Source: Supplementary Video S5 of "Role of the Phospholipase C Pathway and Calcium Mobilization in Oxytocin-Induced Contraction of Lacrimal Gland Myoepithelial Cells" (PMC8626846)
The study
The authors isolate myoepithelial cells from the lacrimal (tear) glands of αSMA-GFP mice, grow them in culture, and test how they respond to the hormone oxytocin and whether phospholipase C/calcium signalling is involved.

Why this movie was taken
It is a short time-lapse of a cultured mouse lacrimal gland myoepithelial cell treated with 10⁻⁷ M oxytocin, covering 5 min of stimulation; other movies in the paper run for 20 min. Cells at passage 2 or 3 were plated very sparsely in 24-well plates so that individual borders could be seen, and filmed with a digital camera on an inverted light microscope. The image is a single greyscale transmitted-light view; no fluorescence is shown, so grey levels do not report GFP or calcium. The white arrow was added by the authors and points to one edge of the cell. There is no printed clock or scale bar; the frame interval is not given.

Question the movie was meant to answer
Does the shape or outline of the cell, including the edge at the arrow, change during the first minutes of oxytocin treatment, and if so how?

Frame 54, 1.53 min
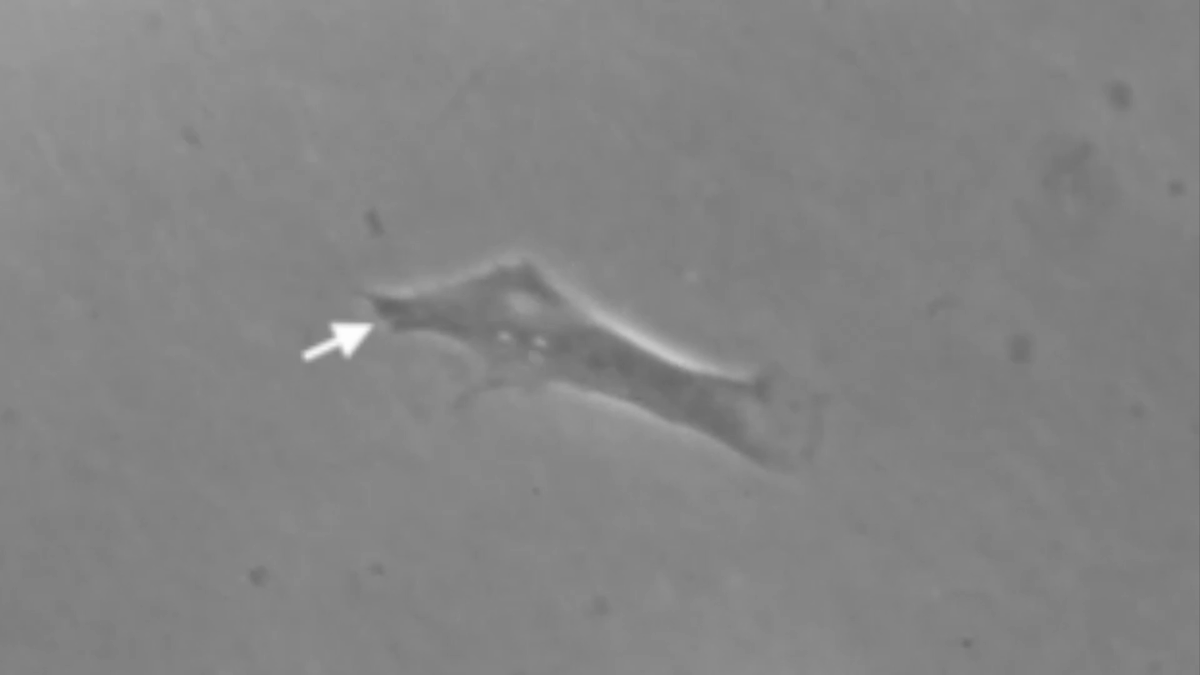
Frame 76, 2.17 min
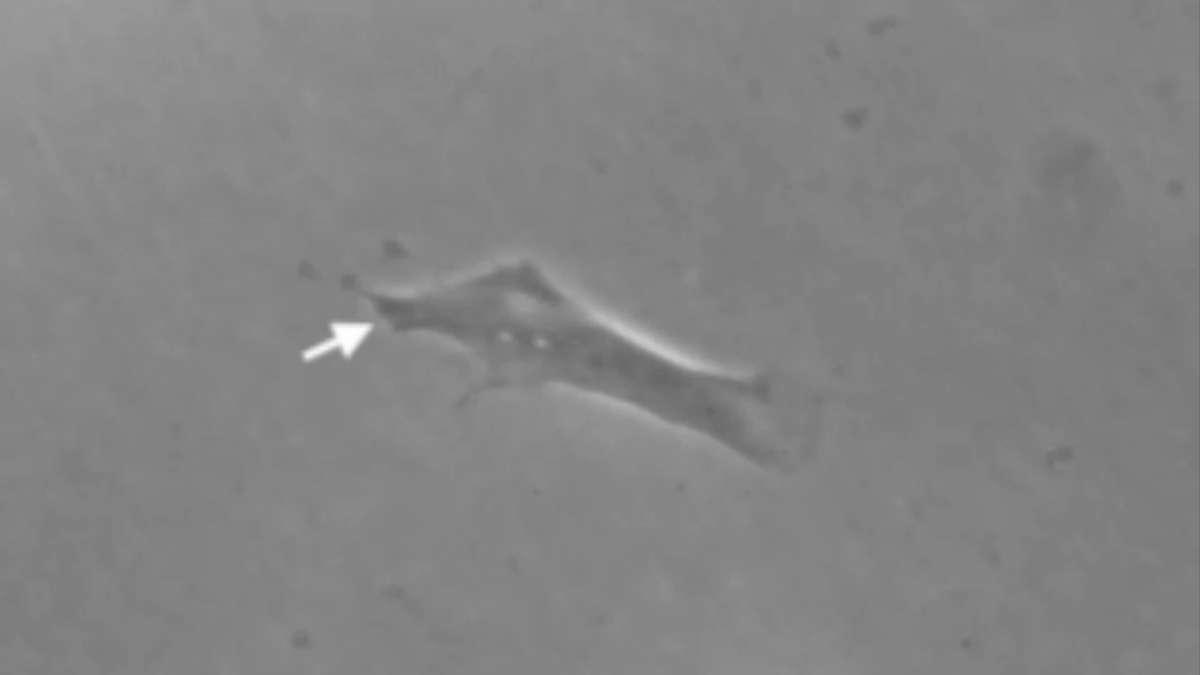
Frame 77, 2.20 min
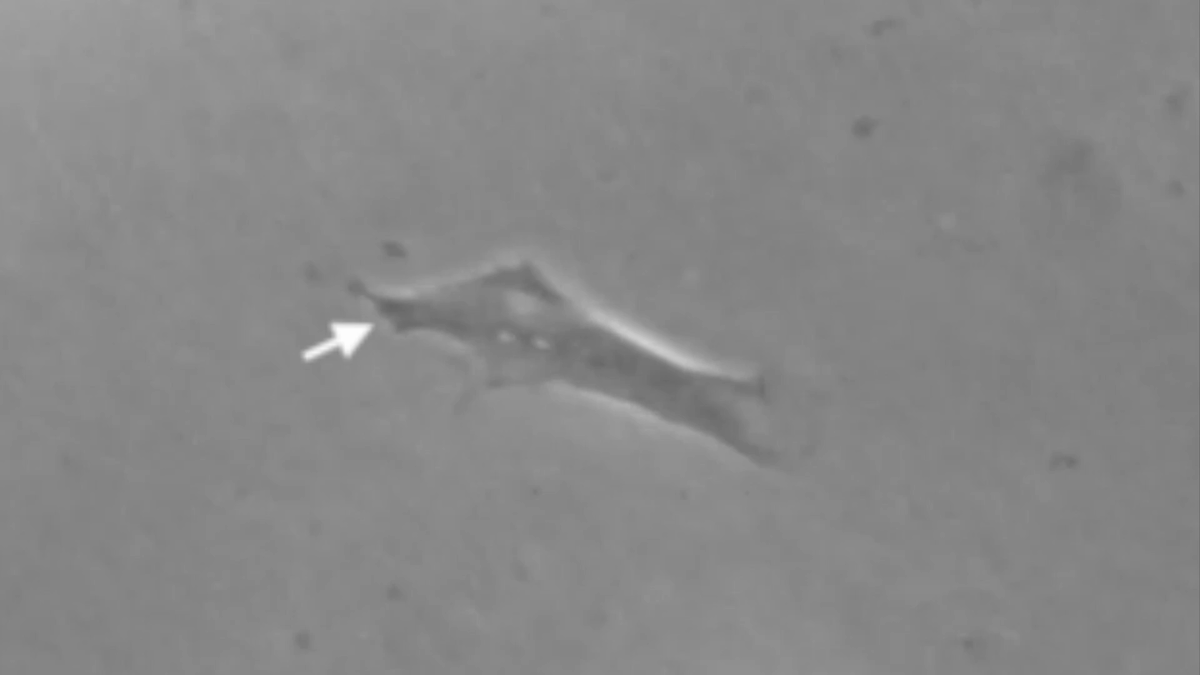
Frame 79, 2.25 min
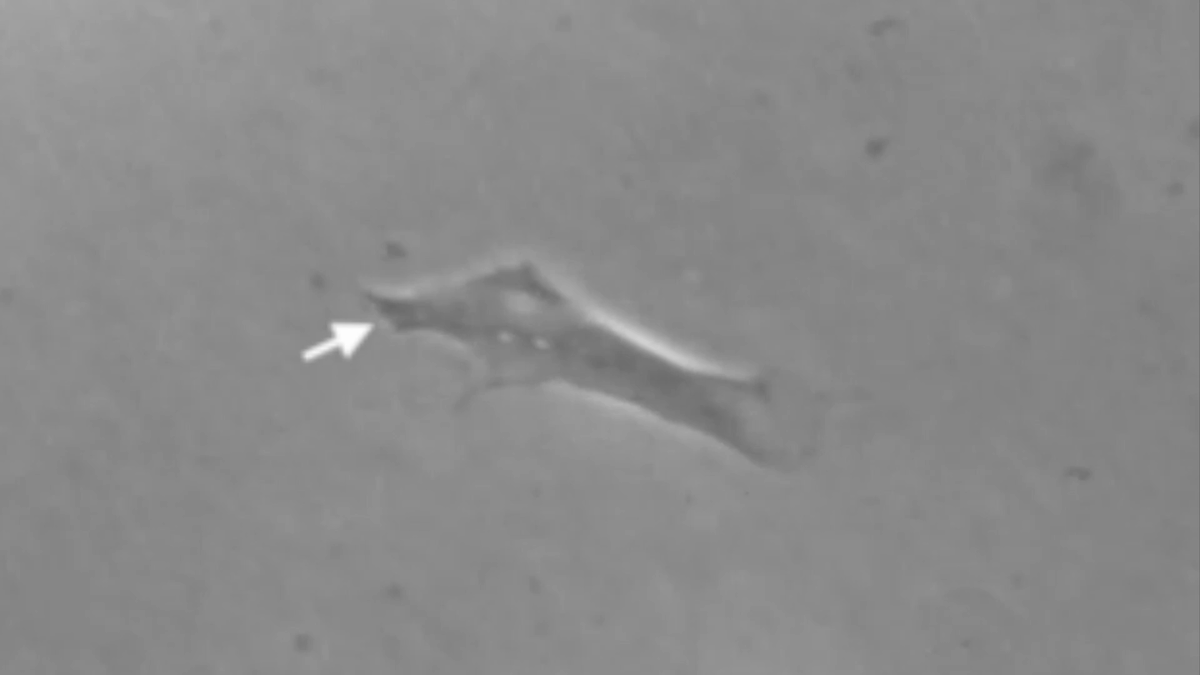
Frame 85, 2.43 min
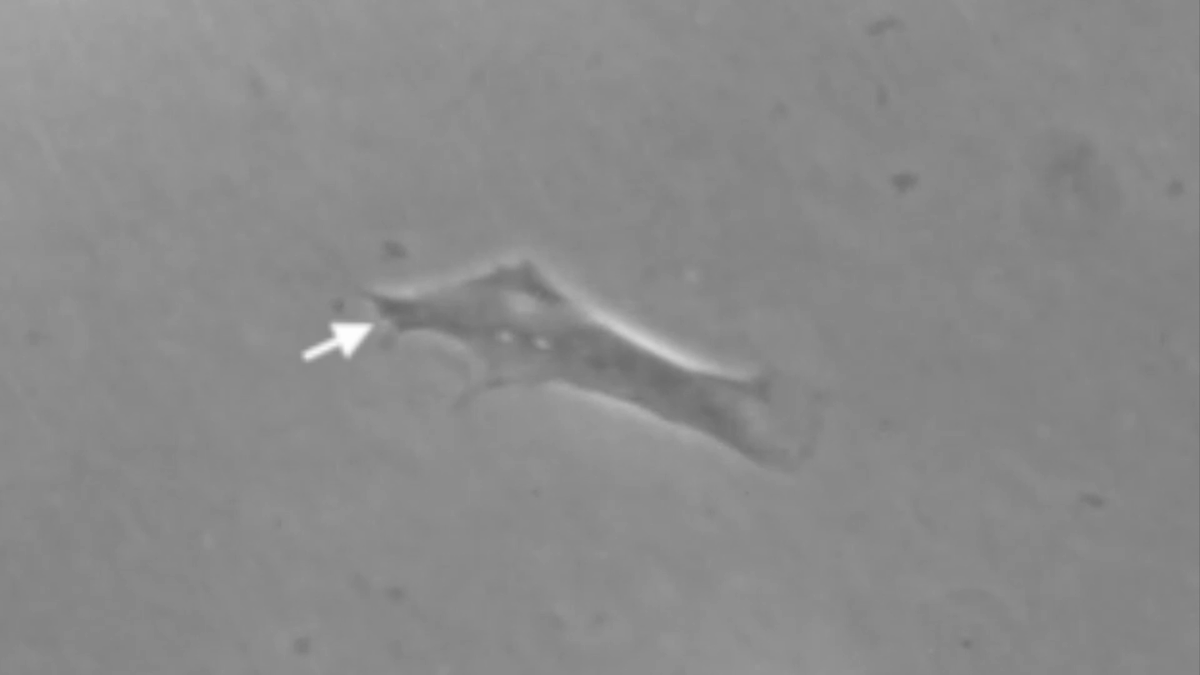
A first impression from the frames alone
One end peels corner-first and faster with time, turning a blunt edge into a point while the opposite end holds. Frames: the blunt edge holds until about 0.9 min, then its lower corner withdraws and the edge becomes an oblique bright-rimmed slope under a point that mostly holds. By the notes' measurements the edge stands under 1% of cell length inside its early outline at 1.53 min and about 6% at 5.00 min, with a faster late rate. Fixed specks and the upper corner do not move. Established: myoepithelial cells contract through actomyosin, and a spread cell can shorten only where adhesions yield. Inference: oxytocin-raised tension finds the weakest adhesion cluster first, and each loss loads the adhesions that remain. The early response would then be set by local adhesion strength and not by uniform shortening, so a perimeter or area score would register it late. Rising tension against constant adhesion, active adhesion disassembly, or ordinary edge turnover could give the same outline.

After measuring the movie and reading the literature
Hormone-treated cell pulls in one end, then faster
In the one tear-gland cell filmed closely, oxytocin is followed by a blunt end creeping inward, speeding up from about 2-3 minutes except near its upper tip, which lags and leaves a point; the authors already describe this edge as contracting.

A cultured myoepithelial cell has to let go of its dish to shorten. The first reader saw one end of an oxytocin-treated cell peel corner-first, speed up, and leave the far end in place, and read this as the weakest adhesion failing first. No film of untreated, inhibited or adhesion-stained cells is available, so that cause cannot be tested. The order of movement could be tested, and it came out against the reader.

In the one cell that can be measured, the withdrawal is real. The blunt edge turns into a slope under a fine point. The swept area grows from about 34 px at 0.5-1 min to 1028 px after 4.5 min, and a bend at 2.55 min fits far better than a line. Fixed specks and the flanks hardly move.

The lower corner does not lead. Measured at right angles to the edge, early speeds are similar along it or higher near the top, depending on how the edge is defined. Fits by position put the speed-up at about 2-3 min, and the lowest position is never the first. One early gradient reading favours the lower corner, but intensity thresholds do not repeat it. Nearest the tip there is little speed-up at all, so the point is simply left behind. The far end holds only in part: its lower corner withdraws 10-12 px, mainly by a step near 3.4 min. I first linked that step to the left end; the new fits show no shared time, and I have withdrawn the link.

The 20-minute movie S3 seems to show the same cell. The whole left end is finally pulled in while the right stays attached and thins. In S4 at least two other cells pull in some margins while fine points remain; they were picked because they moved.

The paper already says most of this. Its S5 legend calls the arrowed edge contracting, its text says contraction shows at 5 min and involves detaching, and Fig. 3A shows the end state. Fig. 6B shows that control cells shrink far less and that 2-APB blocks the response, as 20-minute areas with n = 3. In other cells, contractile pull with sliding and loss of adhesions at a retreating edge is known.

What is left as new is a time course in one cell. Whether oxytocin, rising tension, adhesion loss or ordinary turnover sets it is untested. I score it low.

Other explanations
Rivals 1-3 are competing mechanisms; none was measured.
1. Weakest adhesion cluster first, load passed to the rest (first reader): about 10%. For: most of the edge speeds up and the tip lags. Against: the lowest corner neither leads nor speeds up first, and a corner at the other end also withdraws.
2. Rising tension against roughly constant adhesion: about 40%. For: parts of both ends withdraw. Against: timing is not common to both ends; hinges are about 1.9-2.2 min at right x=785-795 and 2.0-2.8 on most of the left edge, right x=770 slows instead (2.99 to 0.81 px/min), and the right corner moves mainly in one 5-7 px step at 3.4 min.
3. Active adhesion disassembly or sliding: about 30%. Shown in other cells by PMC11217342; nothing here for or against.
4. Spontaneous turnover or a response to fluid addition, for this cell in the first 5 min: about 15%. For: controls also shrink about 2.8% in 20 min; frames 3-5 show a light disturbance that fits an addition (inference). Against: 2-APB blocks the group response; S3 goes on to full withdrawal.
5. Artefact: under 5% for the left edge. 26 near-duplicate frames were found, but specks and flanks stay still. For the faint right lamella, focus or compression is a larger worry.

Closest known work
Nearest: PMC8626846 (source; passages, Figs 3 and 6, S3-S5 opened). Same edge, contraction and detachment. Left as new: only the edge's time course in 1 cell.
PMC9491489 (passages) and PMC11182216 (passages): same laboratory, same 20-min area assay; no edge time course in the passages read.
PMC6028591 (passages): oxytocin contraction of lacrimal acini; no single-cell edges in the passages read.
PMC7463699 (passages): says rear retraction goes with stress-fibre shortening, adhesion sliding and disassembly; other cells, no oxytocin.
PMC11217342 (passages): local traction rise before adhesion sliding; other cells.
PMC4766498 (passages): Rho GTPases in fibroblast edge retraction; other trigger.

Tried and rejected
My first report put a change to uneven motion at about 3.2-3.3 min and linked it to the other end. Hinge fits per position place it at about 2-3 min and show no shared time, so that link is withdrawn. Horizontal row tracking was dropped as proof of order because a turning slant inflates it; normal displacement was used. Row y=328 jumped and was dropped for speed. Tip tracking at -8 was noise. At -16 the topmost position is lost in many frames (82 of 143 found). Block-bootstrap intervals are wide near the tip. S3-to-S5 frame matching gave rough order only, not a clock. Whole-cell area was not segmented; the lamella is too faint, so the reader's remark on late area scores was not properly tested (swept area does rise early).

